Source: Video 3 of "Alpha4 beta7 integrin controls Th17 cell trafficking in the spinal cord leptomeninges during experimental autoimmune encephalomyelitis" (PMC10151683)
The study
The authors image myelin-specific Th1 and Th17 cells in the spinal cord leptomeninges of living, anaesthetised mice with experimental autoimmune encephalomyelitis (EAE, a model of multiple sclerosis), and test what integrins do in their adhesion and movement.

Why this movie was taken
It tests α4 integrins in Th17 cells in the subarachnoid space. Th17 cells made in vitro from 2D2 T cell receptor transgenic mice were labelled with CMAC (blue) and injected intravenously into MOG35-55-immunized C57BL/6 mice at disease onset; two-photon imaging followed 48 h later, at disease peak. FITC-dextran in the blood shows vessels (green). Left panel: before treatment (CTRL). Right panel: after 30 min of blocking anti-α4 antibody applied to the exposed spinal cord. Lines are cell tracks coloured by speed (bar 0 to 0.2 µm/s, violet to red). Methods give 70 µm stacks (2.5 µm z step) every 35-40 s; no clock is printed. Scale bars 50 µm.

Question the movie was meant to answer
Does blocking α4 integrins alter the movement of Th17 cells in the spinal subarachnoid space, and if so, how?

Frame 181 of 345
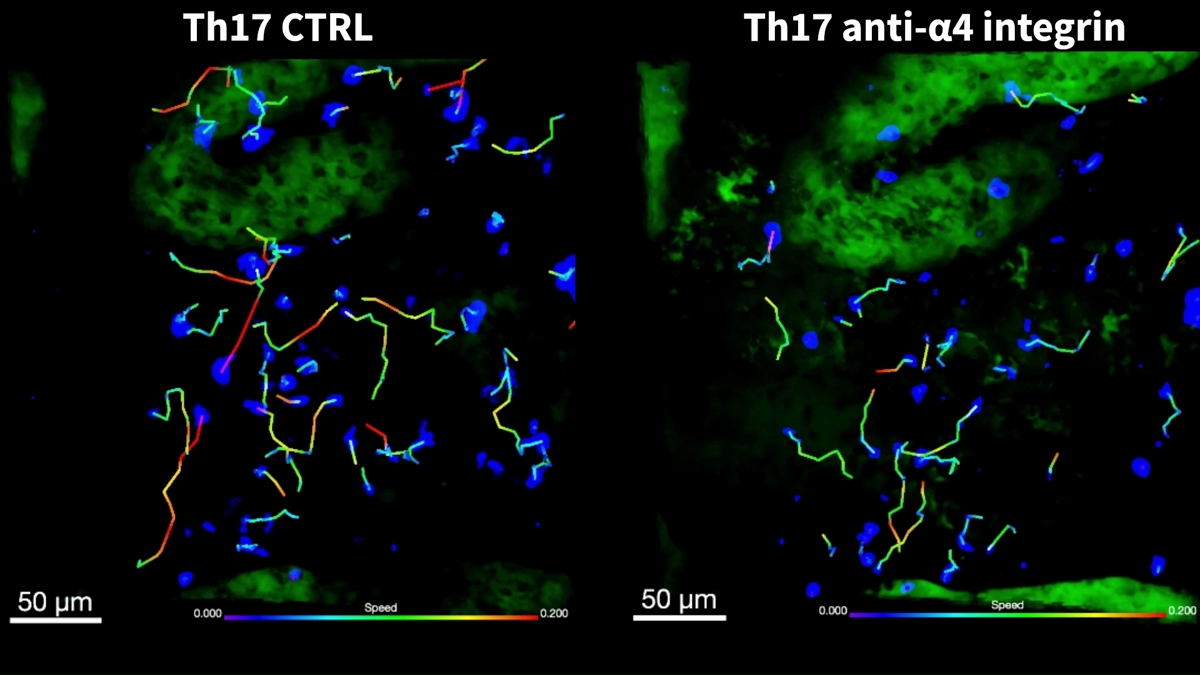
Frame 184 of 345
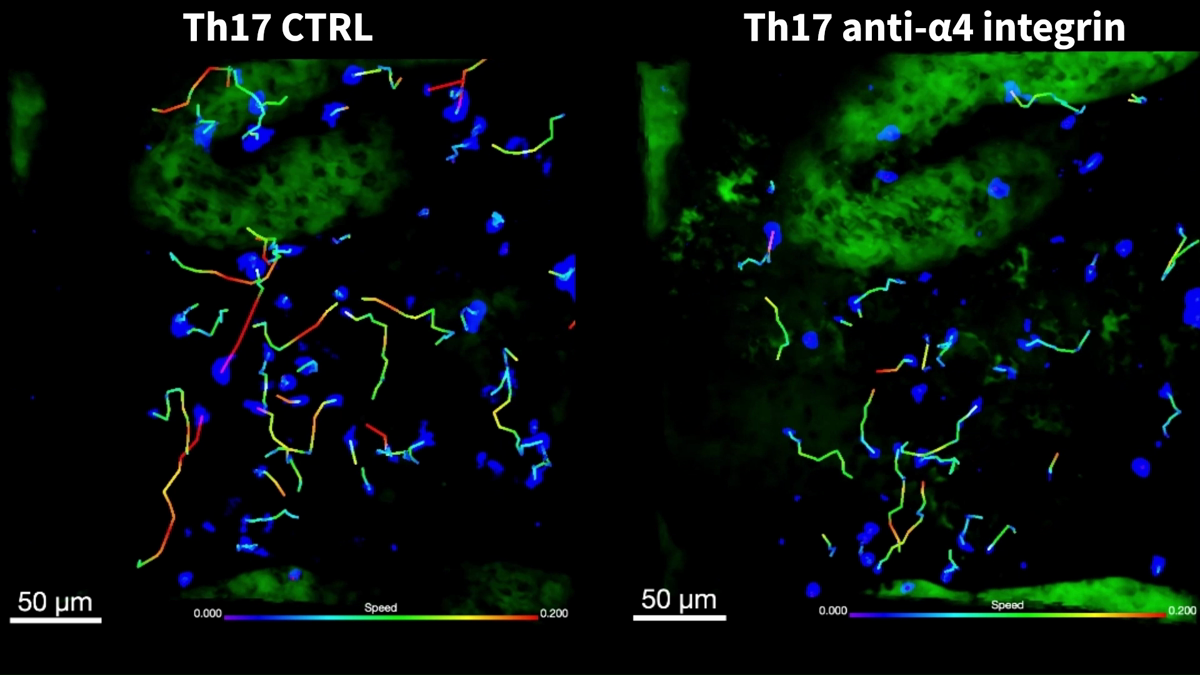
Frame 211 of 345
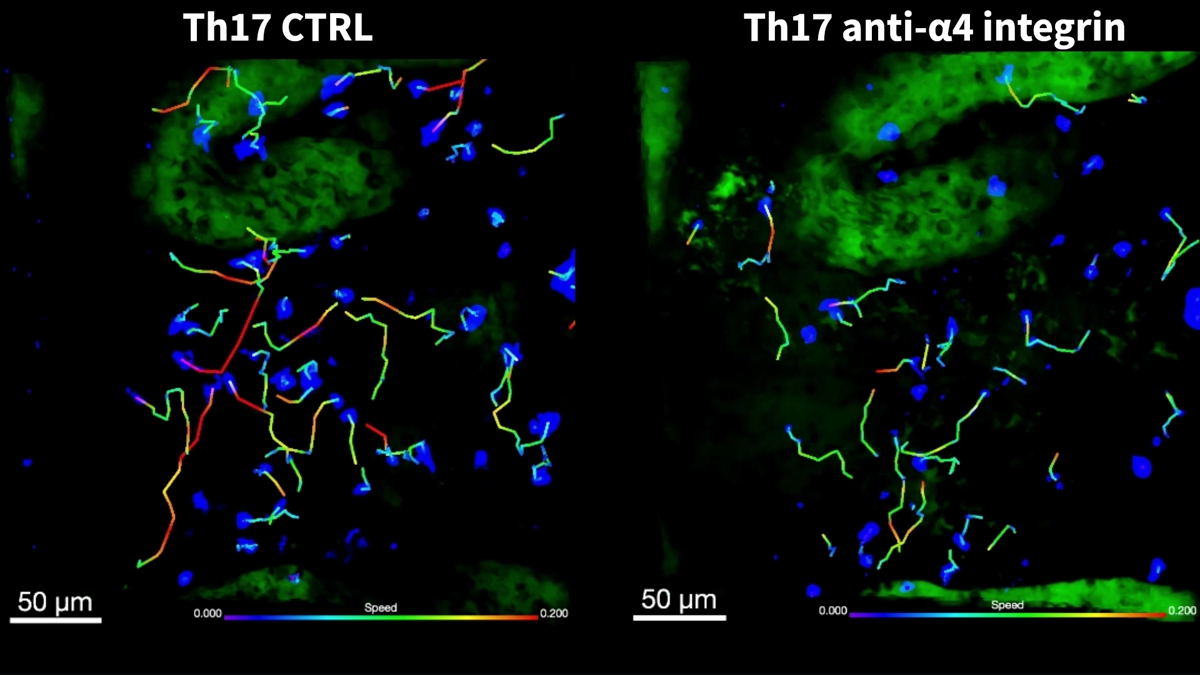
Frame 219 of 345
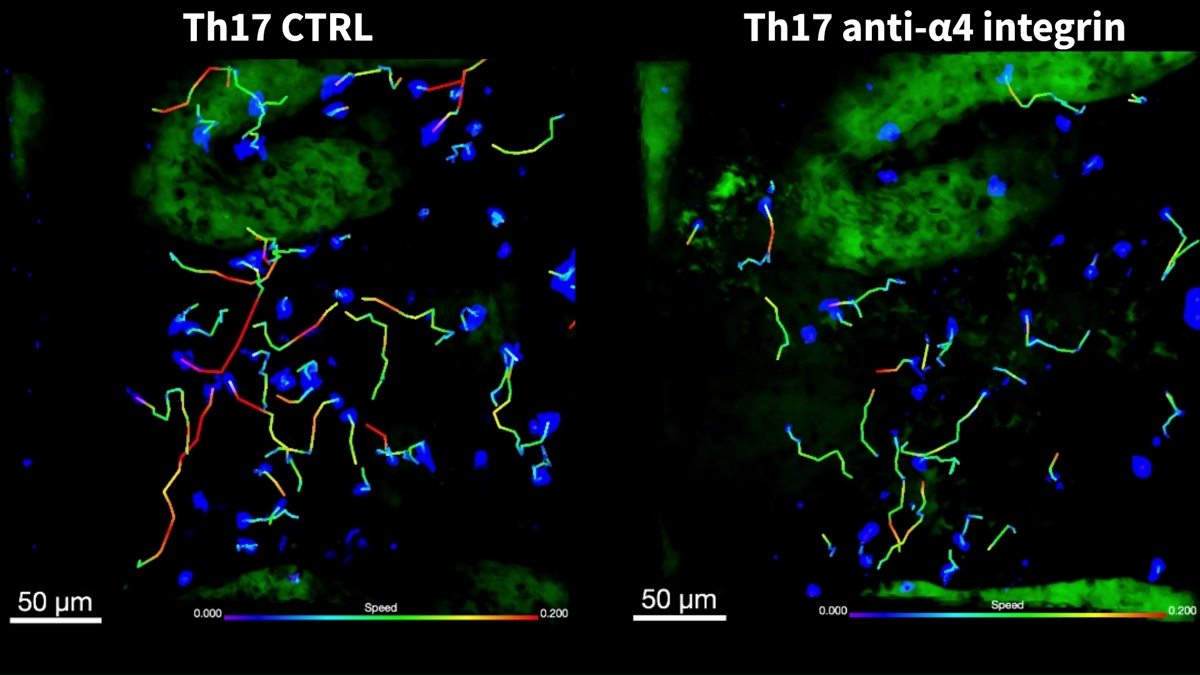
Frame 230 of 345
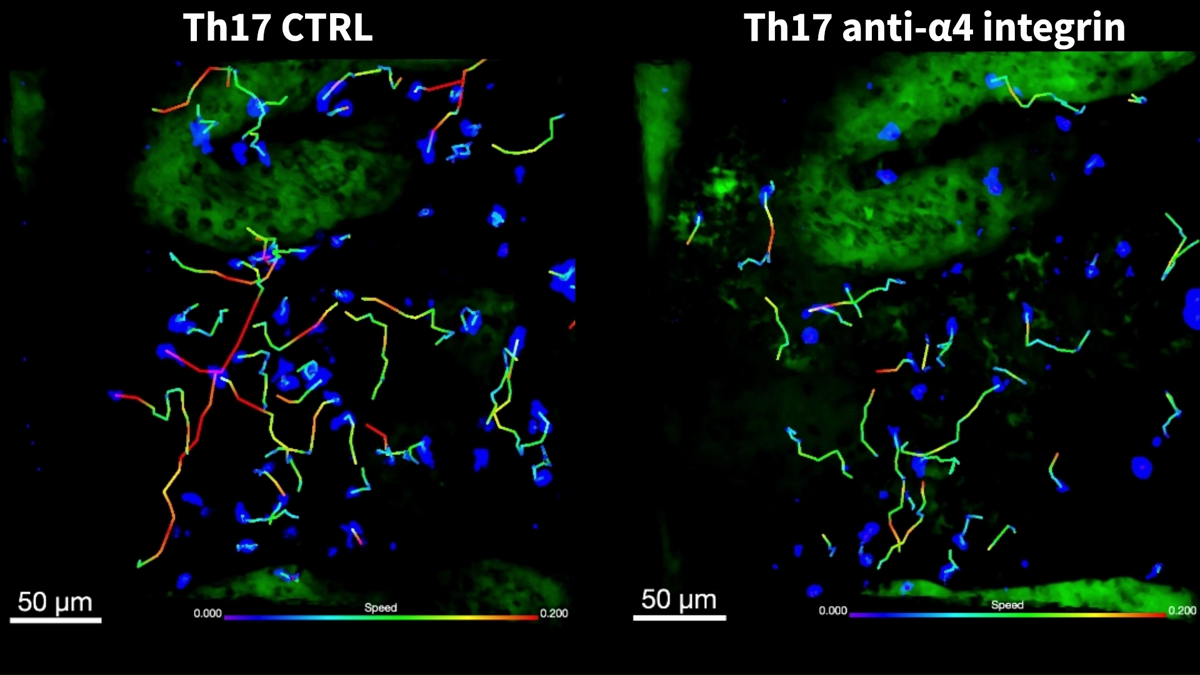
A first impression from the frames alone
Several fast Th17 paths meet at one small junction, where cells turn, cross or reverse. Seen: the long runner comes down from the vessel margin, turns at this spot around frame 201 and leaves sideways without slowing. A second fast cell reaches the same spot from the other side around frames 201-211. From about 245 to 301 a cell leaves it and swings back along the runner's earlier route toward the vessel. At least three near-maximal paths thus share one place and part of one route, in opposite directions. Inference: the spot could be a crossing of collagen or trabecular fibres that guides routes without setting direction, or an unlabelled cell that redirects visitors without stopping them. Chance crossing in a dense projected field, or a track identity swap where cells touch, are the main alternatives.

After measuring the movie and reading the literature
Crossing T cell paths fit chance
In one movie, four immune-cell paths pass through one small spot beside a spinal cord vessel, but randomly shifted and rotated copies of the same tracks often make equally busy crossings, and two of the cells merge there so their identities are uncertain.

At disease peak, Th17 cells wander through the leptomeninges below a looping vessel. The first reader saw several fast paths meet at one small place in the control panel and suggested a hidden fibre crossing or unlabelled cell that redirects visitors. Depth, fibres and unlabelled cells cannot be seen in this projected movie, so that mechanism is untested.

The meeting place itself is there. The movie holds 23 imaged stacks, and four of 38 digitised tracks pass within 4.4 µm of one point. Runner A descends from the vessel margin, turns at stacks 12-13 and leaves sideways. Cells B and C arrive from below and from the right at stacks 14-15; one then heads up toward the vessel while the other drops a little and lingers. A slow cell comes close at stacks 20-21. No labelled cell lay there in the first twelve stacks, and drift was negligible.

Several details of the reading change. The cell travelling back toward the vessel is drawn as B passing on, not the runner reversing. Its path coincides with A's for about 14 of 54 µm, mostly as an oblique crossing. A stays fast, but it exceeds the colour scale, so 'without slowing' cannot be taken from colour. B and C merge exactly where they turn, so which took which exit rests on the authors' manual tracking.

Is the spot special? I compared the tracks with randomly rotated, reflected and shifted copies, using the busiest place in each field because the spot was chosen after seeing it. Copies were at least as busy in 100 and 109 of 150 runs for all tracks, but only 26 and 30 of 150 for long tracks. Fast stretches alone showed no excess. Three tracks meeting within four stacks, as here, occurred in 58 of 60 copies. Planted hubs of five and seven tracks were recovered, but a weak effect of three or four would be missed. Other panels hold more branched sites, though that count includes loitering cells.

Chance crossing plus one ambiguous contact is therefore the best explanation, about 75% likely. The null ignores vessels and depth, so this is inference. Fibre guidance stays plausible in general: T cells follow collagen in other tissues, and doubling back is common. The nearest study, from the same laboratory, reports constrained Th17 cells and two-way Th1 movement, but no shared junction.

The source paper draws these tracks in Figure 6A, and its plots discard position. Raw z-stacks with second-harmonic imaging would decide.

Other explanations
1. B/C identity swap, about 35%, compatible with the main explanation. FOR: merged mass at stack 15; under a swap C runs nearly straight on. AGAINST: step speeds are more continuous as drawn, and the authors tracked manually in 3D renderings, which may have separated the cells in depth. Either way one of the two turns sharply. Untestable without z.
2. Fibre or trabecular crossing that guides routes, about 13%. FOR: T cells follow collagen in other tissues and a leptomeningeal collagen network is described. AGAINST: no measured excess of crossings, short route overlap, no fibre channel.
3. Unlabelled cell or local cue that attracts or redirects visitors, about 7%. FOR: A, B and C come close in time; C lingers. AGAINST: A passes fast; three-track meetings occur in 58/60 randomised fields; no label.
4. Drift or stage shift: rejected, below 0.5 px.
5. Different depths, so the paths never meet: untested; would favour chance.

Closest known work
Nearest opened: PMC6813462 (passages), same laboratory and preparation. Th17 cells in the SAS are constrained with a preference for radial movement; Th1 cells move along the rostro-caudal axis in both directions, which the authors say does not indicate a chemotactic factor. Same: two-way movement. Differs: population result, no shared junction.
PMC5116921 (review, passages opened): leptomeningeal collagen network and T cell contacts with macrophages and APCs; no crossing analysis.
PMC5063845 (review, passages opened): T cells follow collagen-rich fibrils and often double back.
PMC7907143 (passages opened): CD8 T cells associate with SHG fibres in infected brain; it cites such fibres in EAE brain and spinal cord.
PMC7237890 (title and opening only, a check, not opened): perivascular guidance in spleen.
Left as new: only a single crossing that does not exceed chance, so nothing I would claim.

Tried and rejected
Drift. A resident labelled cell (0 pixels in stacks 0-11). Excess of crossings among all, long and fast tracks. Excess of near-simultaneous meetings. Unusual empty-then-occupied history (overlapping windows, descriptive). Blob area as identity tag for B and C: too variable. Depth: not recoverable.
Limits: tracks were digitised by hand with many slow and short ones omitted (89% of drawn pixels recovered); fast stretches hidden under blue cells may be missed; the ring-arm count mixes crossing and loitering.

